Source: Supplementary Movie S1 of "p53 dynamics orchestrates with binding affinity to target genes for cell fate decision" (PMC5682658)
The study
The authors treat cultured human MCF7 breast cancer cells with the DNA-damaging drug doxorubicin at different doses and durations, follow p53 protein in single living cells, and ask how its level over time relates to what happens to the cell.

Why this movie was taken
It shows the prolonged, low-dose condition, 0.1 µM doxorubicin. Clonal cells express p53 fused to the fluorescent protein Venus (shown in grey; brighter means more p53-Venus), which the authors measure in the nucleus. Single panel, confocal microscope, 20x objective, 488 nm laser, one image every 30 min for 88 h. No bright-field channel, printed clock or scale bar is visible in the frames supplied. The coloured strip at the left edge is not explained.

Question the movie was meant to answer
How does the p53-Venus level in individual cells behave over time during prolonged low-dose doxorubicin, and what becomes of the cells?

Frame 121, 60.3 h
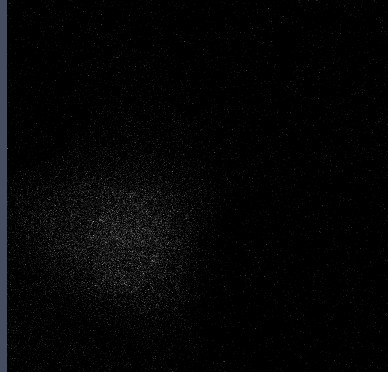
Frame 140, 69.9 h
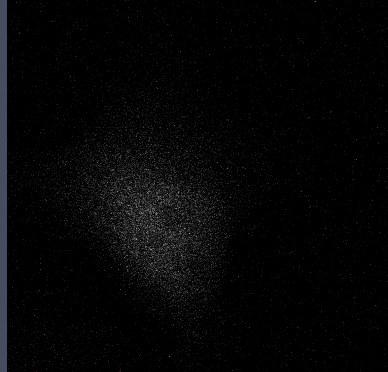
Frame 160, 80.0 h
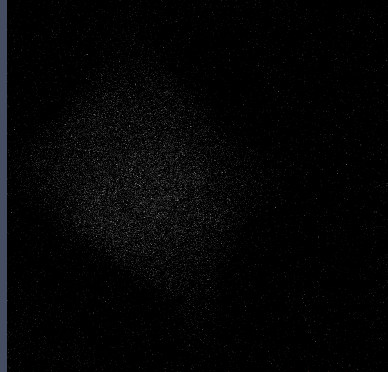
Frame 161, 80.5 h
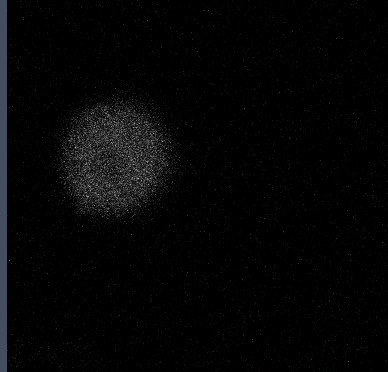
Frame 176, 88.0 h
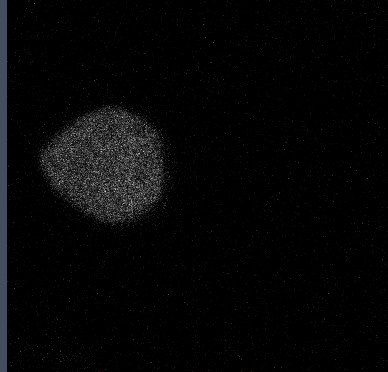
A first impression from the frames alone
After the collapse p53 keeps rising and does not fall for 7.5 h, as if the feedback loop had stopped. Seen: the disc gains about a third in brightness and a quarter in total by 85.5 h, and the total has not fallen by the end (notes). Earlier the same cell rose and fell about every 7 h, with highs lasting only a few hours. Established knowledge: MDM2 is short-lived and must be resynthesised, so a cell that stops transcribing, in mitosis or early death, can lose MDM2 and stabilise p53; prolonged mitosis can also stabilise p53 through 53BP1 and USP28. Inference: rounding may uncouple p53 from MDM2 rather than p53 causing the rounding. A prolonged mitotic arrest would explain both the rounding and the rise without division. Alternatively, a dying cell may take up fluorescent doxorubicin or gain autofluorescence in this channel.

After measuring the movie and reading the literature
Dying cell's p53 glow creeps up, then plateaus
After one doxorubicin-treated breast cancer cell collapsed into a ball, its p53 glow rose slowly by about a third and then levelled off, which fits the 'terminal pulse' of dying cells already reported by the authors and does not show that the p53 feedback loop had stopped.

The tests that would decide this claim cannot be run here: there is no MDM2 reporter, chromatin marker, cell-height measurement or drug-only control. What follows concerns one cell.

The last cell of Movie S1 collapses into a disc at 80.5 h and never divides. Its summed p53-Venus signal then rises 29% by 85.5 h and 38% by the end; a fixed aperture gives 34%. Gain, saturation, background and repeated frames do not explain this.

Several measurements go against the reader's title. The disc's centre dims by 13-16% after 85.5 h as its outline enlarges, and the sum is flat over the last four frames. About half of the early gain comes in the first half hour, possibly the collapse still settling. The climb is slower and no larger than earlier upstrokes: 1.33-fold in 7.5 h against 1.37-1.48-fold in 3-4.5 h. Recording stops after about one pulse period, so a missing fall is weak evidence. The edge also sharpens from 14 to 8 pixels. Allowing for edge width and area leaves the upward slope, so focus is not an obvious sole cause, but height remains unknown.

The effect was clear in one of two collapses that could be followed. In S3 the sum gained only 7-8% in 3 h, and its brightening came largely from shrinkage. S2 has no collapse.

The source paper already names and plots the final high phase as a 'terminal pulse', with two of three traces staying high until tracking ends. It attributes it to falling MDM2 and rising active ATM and reproduces it with MDM2 loss or Nutlin-3. Target-gene transcripts are raised at 72 h in the population, so transcription is not generally off there. Supplementary figure images could not be opened.

Left over is the order of events: whether rounding causes the late drift. Nothing measured supports this over the authors' order. Mitotic arrest is a fair mechanism on paper, since MDM2 decays within half an hour in arrested mitosis, but damaged p53-competent cells usually stop before mitosis. The nearest other result, p53-Venus rising steadily before death under high etoposide, also points to the ordinary order.

Verdict: a modest brightening is seen in one cell that is probably apoptotic; its cause is untested, and the main biology is already in the paper. Z-stacks with a volume marker, an MDM2 reporter and a drug-only control would settle it.

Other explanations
1. Rounding stops the feedback (MDM2 lost), so p53 drifts up as a consequence: about 15%. For: slow rise with no fall in the sum; paper reports lower MDM2 in the 72 h population. Against: no MDM2 readout; S3 weak; core dims after 85.5 h; only about one pulse period (peaks 100, 115, 127, 141) is recorded after collapse, so absence of a fall is weak evidence. MDM2 loss before collapse, the authors' version, is a different claim and belongs to the best explanation.
2. Prolonged mitotic arrest: about 8%. For: rounding without division; MDM2 half-life about 29 min in arrested mitosis (PMC11821534). Against: DNA-damaged p53-competent cells usually stop before mitosis (established; PMC12316910 abstract). A dim central patch recurs in frames 162-169 but its depth (z -2.3 to -3.3) barely exceeds bright extremes (z up to 2.9), so it neither proves a nucleolus nor excludes mitosis.
3. An ordinary last pulse in a rounded cell: about 20%. For: core peak then dip; usual sum. Against: slower upstroke, sum not falling.
4. Doxorubicin or autofluorescence supplying the gain: 10-15%; one 488-nm channel, no dye-only control.
5. Focus or cell height supplying the gain: 30-35%; edge width correlates, but does not remove the time slope.
6. Gain change, splicing, saturation: under 5%.
Items 3-5 can overlap with the terminal pulse, so figures do not sum to one.

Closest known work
PMC5682658 (source, opened): nearest. Same event, same MDM2/p-ATM imbalance; differs in reading p53 as cause of death. Left as new: only the slow gain after rounding in one cell, and the untested reversed order.
PMC3702437 (opened passages): U-2 OS and A549 p53-Venus cells, high etoposide, monotonic p53 rise then death, attributed to differential Mdm2 upregulation; rise is before death, not after rounding.
PMC11821534 (opened passages): MDM2 decays (half-life about 29 min) in mitotic arrest; same logic as the mitotic reading, without doxorubicin.
PMC4946878 (opened passages): 53BP1-USP28 drive p53-dependent arrest after prolonged mitosis.
PMC2713228, PMC8687238, PMC12316910, PMC7644884: abstracts only.

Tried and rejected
Duplicate or spliced frames, saturation, gain drift: not found. Shrinkage as sole cause in S1: rejected, since the sum rises too. Focus as sole cause: not supported by regression on edge width, but not excluded because height is unknown. Mask effect: fixed aperture agrees. S3 repeat: weak; S3 edge widths from frame 53 failed to compute and are unused. Nucleolus reading of dim patch: dropped as evidence. Supplementary figure images: refused.

